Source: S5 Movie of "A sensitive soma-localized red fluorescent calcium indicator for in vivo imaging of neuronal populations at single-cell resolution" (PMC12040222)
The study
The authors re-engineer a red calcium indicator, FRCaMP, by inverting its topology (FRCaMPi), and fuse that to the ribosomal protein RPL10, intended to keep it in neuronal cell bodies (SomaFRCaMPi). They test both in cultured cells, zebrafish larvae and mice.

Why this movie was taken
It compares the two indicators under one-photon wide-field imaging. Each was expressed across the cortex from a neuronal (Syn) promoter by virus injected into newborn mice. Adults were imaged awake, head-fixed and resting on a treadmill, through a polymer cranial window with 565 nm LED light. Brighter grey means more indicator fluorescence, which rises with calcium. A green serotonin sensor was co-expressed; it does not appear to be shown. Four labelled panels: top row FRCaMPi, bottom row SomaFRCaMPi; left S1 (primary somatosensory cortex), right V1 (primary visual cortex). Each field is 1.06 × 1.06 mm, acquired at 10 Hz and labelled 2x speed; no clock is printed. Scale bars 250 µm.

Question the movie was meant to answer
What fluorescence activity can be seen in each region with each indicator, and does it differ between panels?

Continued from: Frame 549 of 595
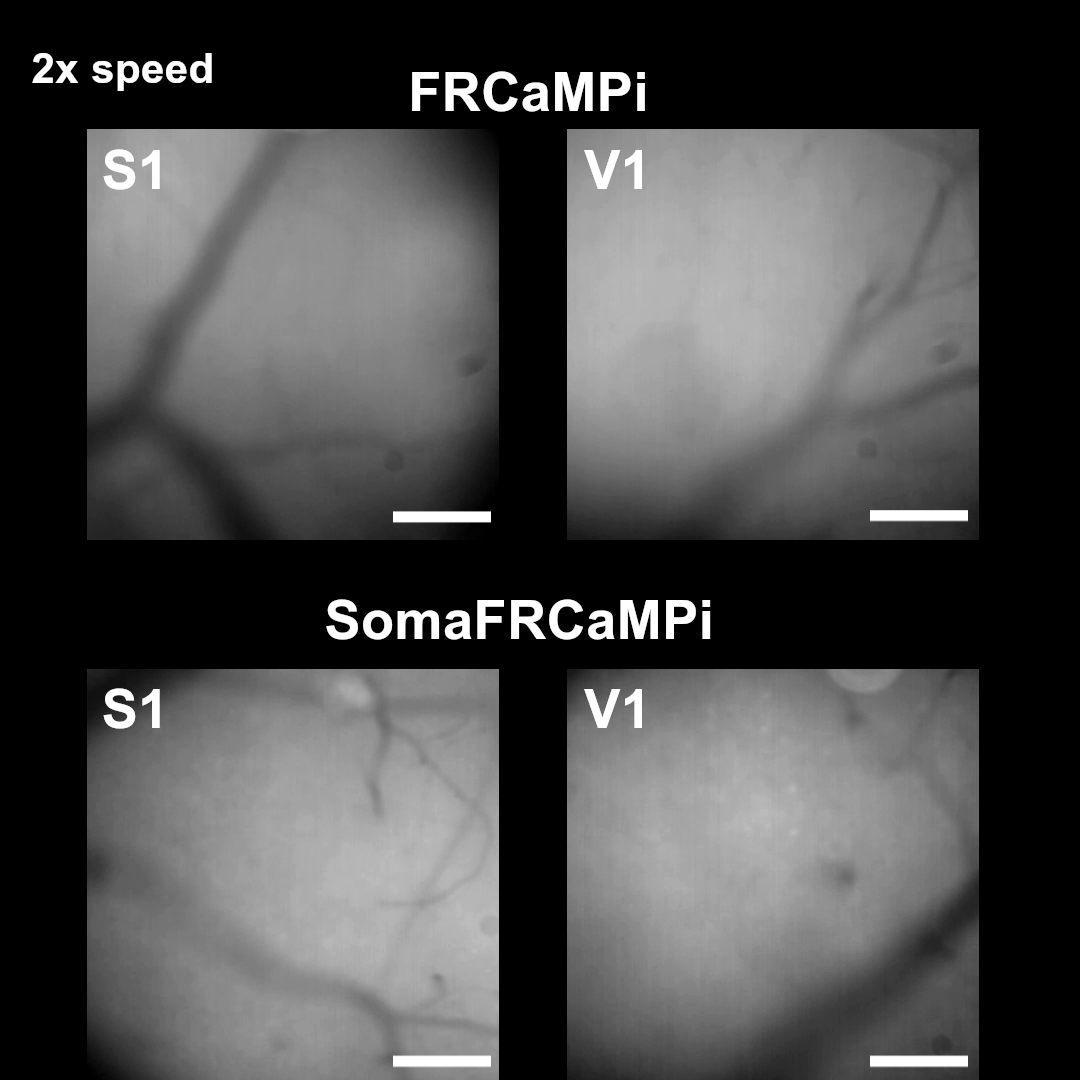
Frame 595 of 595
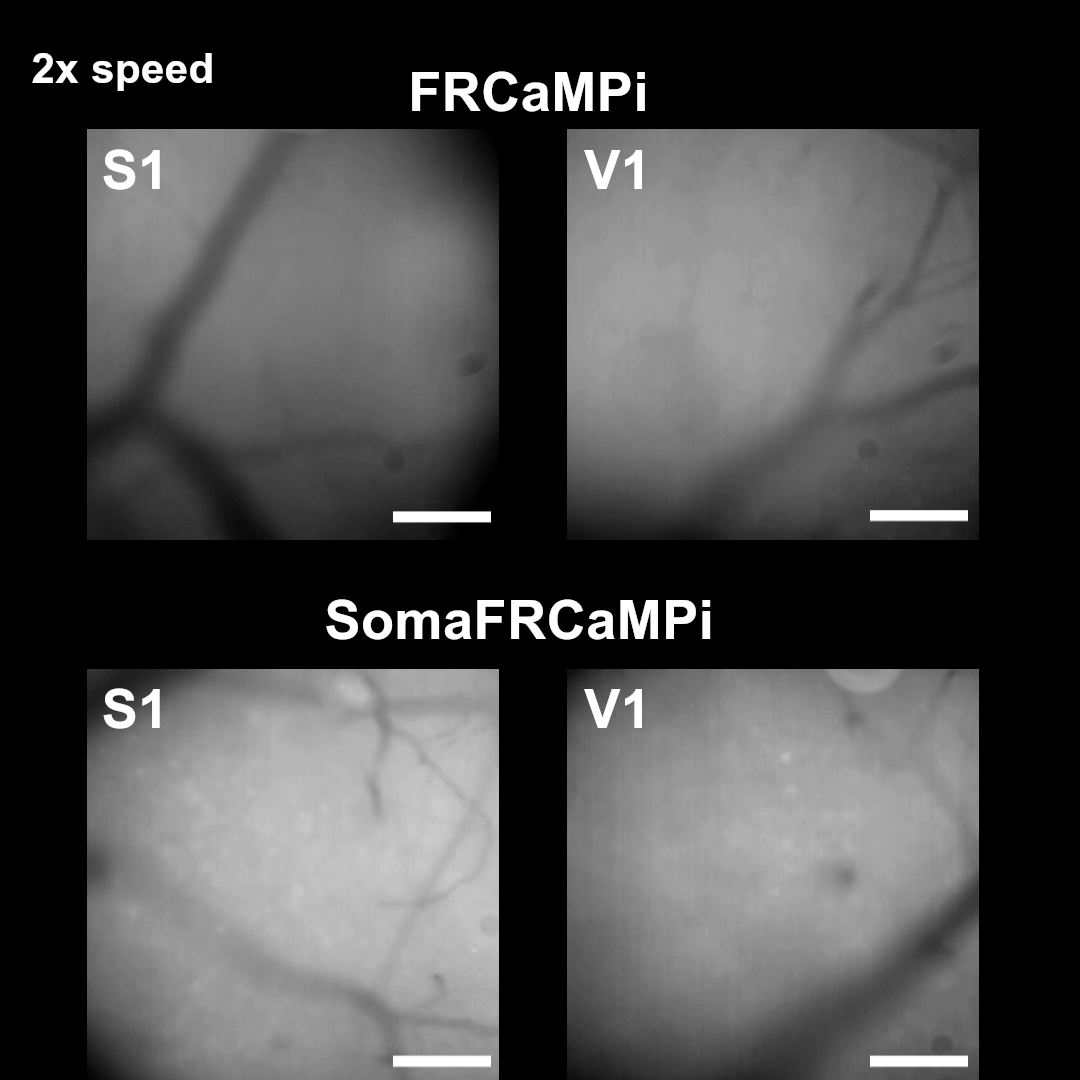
Neurons in the SomaFRCaMPi V1 field quieten, then fire another strong shared burst about 1.4 s into the interval (taking distinct exposures as 0.1 s apart). A modest diffuse rise with few distinct somata precedes it. At its height, cells above the dark spot stay distinct within the glow, which collapses by 1.9 s. A weaker rise follows at 2.6 s, with a cluster just above the spot. As it fades, two somata well above the spot become the clearest, so firing probably passes to different cells. The roughly 2 s gap before the strong burst argues against a steady sub-second rhythm.

SomaFRCaMPi S1 lights about a dozen cells early, loses most of them by the V1 burst, then ends with its largest set, many distinct somata on both sides of the large vessel within a local glow. This looks like loosely grouped firing, smaller than a V1 bout. FRCaMPi V1 shows its largest event: the whole field brightens to about 30% above its earlier level, peaks half a second in, and fades by 2 s without resolving a soma. This is a plausible pooled neuropil response, though blood volume or stray light could contribute. FRCaMPi S1 ends at its dimmest, about 15% down.

Only SomaFRCaMPi has resolved somata in this movie. This fits reduced neuropil signal, though expression, focus and activity may also differ between fields.

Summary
Spiking lets calcium into cortical neurons and brightens the indicator; pumps and buffers then clear the calcium. One-photon light pools each cell's signal with that of neuropil and out-of-focus cells, so RPL10 tethering should help somata stand out. About one movie frame in three repeats the previous exposure. If distinct exposures are 0.1 s apart, the record lasts about 40 s.

The SomaFRCaMPi V1 population alternates between sparse firing and shared bouts. A first bout ends by about 5 s, and repeated bouts culminate at 10-12 s. Others peak near 15, 17, 26, 31 and 33 s, three bursts follow 0.7-0.8 s apart at 34-36 s, and another strong one comes near 38 s. The active somata partly change between bouts, and the longest sparse stretch lasts about 5 s. Isolated somata typically rise over about 0.5 s and lose half their signal in 0.4 s.

SomaFRCaMPi S1 neurons fire in smaller, local groups, most numerous near 3-4, 6, 23, 29, 32, 37 and 39.5 s. FRCaMPi tissue varies diffusely, usually by about 10%, with one V1 rise of about 30% near 37 s. Resting spontaneous activity is the likely source, since no stimulus is described.

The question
SomaFRCaMPi reports both single-cell and pooled activity, whereas FRCaMPi shows only diffuse change. In V1, somata stand out at frames 181 and 595 but are nearly absent at 467. In S1, scattered somata are visible at 259 and 467 and numerous at 595. FRCaMPi S1 and V1 resolve no soma at any time.

The movie answers the descriptive question clearly, but the cause only partly. Weaker neuropil signal under RPL10 tethering fits the paper's two-photon V1 recordings, where FRCaMPi fills the neuropil and SomaFRCaMPi shows discrete cell bodies. It also fits ribosome-tethered jGCaMP8, which leaves little neuropil signal (PMC9899252). Yet fields, vessels, and possibly focus, expression and activity differ. The S1-V1 contrast likewise comes from single fields. Large bouts still produce a glow that can hide cells, and raw brightness gives no ΔF/F or spike validation.

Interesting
1. The V1 bout before frame 179 shifts its brightest region by 0.2-0.25 mm in about 0.6 s. This could be sequential recruitment, at roughly 0.4 mm/s. Confidence is low to moderate, because display saturation and blood flow could distort it. Faster imaging with haemodynamic correction and electrode arrays would test it.

2. The V1 glow can fall by 14-18% between successive exposures (frames 181, 234 and 546), faster than somata usually lose their signal. Synchronous spiking may stop suddenly, but fast neuropil signal, stray light or movement may add to it. Lamp flicker is unlikely, since the outline of the pale disc at the field edge does not brighten with the tissue. Confidence is high for the mismatch, low for its cause. A calcium-insensitive reference channel and local field recording would separate these. The same recording should check for abnormal hypersynchrony, reported in some transgenic GCaMP6 mice as brief, large events that are rarer in visual cortex (PMC5604087); this movie cannot diagnose it.

3. Some V1 somata stay bright as the pooled glow collapses (frame 181). They may fire later, or clear or buffer calcium more slowly than whatever makes the glow. Confidence is high for the lag but low for its cause, because unmasking improves contrast. Two-photon imaging with cell-attached recording of the same cells would tell.

4. S1 is not simply quieter: groups of about ten cells fire together in changing parts of the field (frames 340, 439, 487 and 592). Confidence is moderate to high. Longer recordings of both areas in the same animal, with whisker and pupil tracking, would show whether movement or arousal drives them.

